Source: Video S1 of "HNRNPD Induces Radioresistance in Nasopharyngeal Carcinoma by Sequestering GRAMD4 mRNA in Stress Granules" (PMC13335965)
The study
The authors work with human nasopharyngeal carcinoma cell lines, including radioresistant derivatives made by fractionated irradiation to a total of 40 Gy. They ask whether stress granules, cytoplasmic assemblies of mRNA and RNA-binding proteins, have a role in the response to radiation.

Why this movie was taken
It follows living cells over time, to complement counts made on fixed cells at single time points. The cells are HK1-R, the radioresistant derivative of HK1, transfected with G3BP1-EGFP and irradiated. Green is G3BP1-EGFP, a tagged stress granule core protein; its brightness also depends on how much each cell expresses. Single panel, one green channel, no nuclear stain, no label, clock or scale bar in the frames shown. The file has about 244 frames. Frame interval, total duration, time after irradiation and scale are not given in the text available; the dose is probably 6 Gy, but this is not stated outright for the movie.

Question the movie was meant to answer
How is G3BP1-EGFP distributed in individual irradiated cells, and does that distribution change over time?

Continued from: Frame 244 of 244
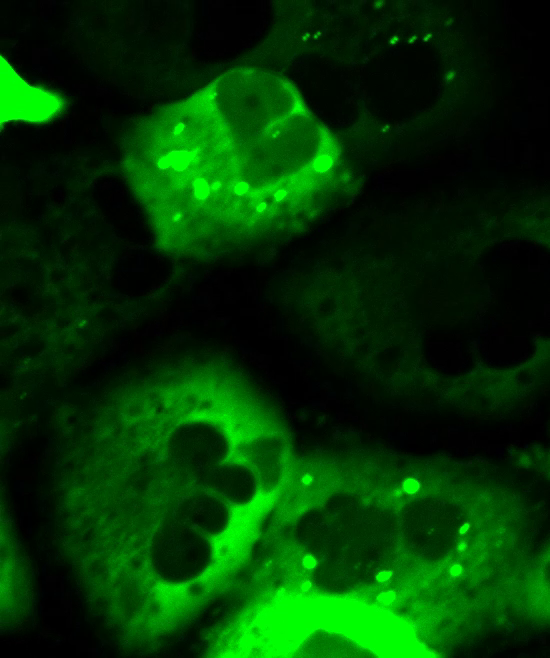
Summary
G3BP1 normally disperses among translating mRNAs; in other systems, mRNA released from polysomes condenses with G3BP1 into stress granules [PMC10824102]. Here most cells begin with faint, diffuse reporter (frame 1), which then brightens in many, probably through continuing expression. The first cell, with two probable nuclei, forms foci by frame 14. The second, beside the saturated cell, follows by frame 33, when many small foci give way to a few large perinuclear bodies. By frame 107 a third cell develops fine foci that stay small and later thin out as its diffuse reporter fades. A fourth, pressed against a diffuse two-nucleus cell, shows fine specks by about frame 170 while its cytoplasm dims. In the first two cells, granules touch, join, round up, split and move with the cytoplasm through frame 244, while new small foci appear. Neither clears its granules. The scalloped-nucleus cell brightens but stays diffuse. The second cell draws in and respreads, so death is not established. The saturated cell remains motile, but its granules cannot be assessed.

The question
Partly answered. G3BP1-EGFP distribution differs between cells and changes over time: diffuse in most at frame 1, condensed in the first cell by 14, in the second by 33, as fine foci in the third by 107 and the fourth by about 170, and still condensed in the first two at 244. The third cell's visible foci fall from about eighteen (107–118) to about six (230–244), which may be partial dissolution, focus change or cytoplasm leaving the field. The scalloped cell stays diffuse (62, 129, 194, 244) although brighter than the first cell was when that formed granules, so reporter level alone does not predict granules. The first cell keeps its granules while its own dispersed signal rises roughly twenty-fold. The movie does not show whether radiation caused assembly, since it has no unirradiated control, nor when it occurred after irradiation. Overexpression may contribute, since G3BP1 overexpression alone can drive granules [PMC13036192]; foci are not confirmed by a second marker, and few cells are followed in one focal plane. Later dissolution remains possible.

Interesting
Granules can touch and separate repeatedly (148, 186, 219), one pinches off a fragment (203–209), yet some merge and round up (107). Their surfaces or internal stiffness may limit mixing. I am moderately sure, because overlap in depth can mimic contact. Fast z-stacks, photobleaching half a granule and two-colour G3BP1 labelling would test this.

The second cell coarsens its foci, whereas the third keeps them fine through frame 244. At frame 107 their diffuse reporter is similar, so reporter concentration at that moment does not obviously separate them; free mRNA or cytoskeletal transport may. Later the second brightens while the third dims. The difference is clear here, but rests on two cells. Single-cell translation reporters, poly(A) imaging and microtubule disruption could separate these causes.

The second cell's nucleus holds more haze than the third's (107, 129, 244), with small dark spots that could be nucleoli, and each probable nucleus of the first cell carries a tiny speck that moves with it through most of the movie. Some G3BP1-EGFP, or cleaved EGFP, may enter nuclei, though I am unsure: out-of-focus cytoplasm or cytoplasmic folds could explain both. Confocal stacks with a nuclear dye, and fractionation with immunoblotting for intact fusion protein, would decide.

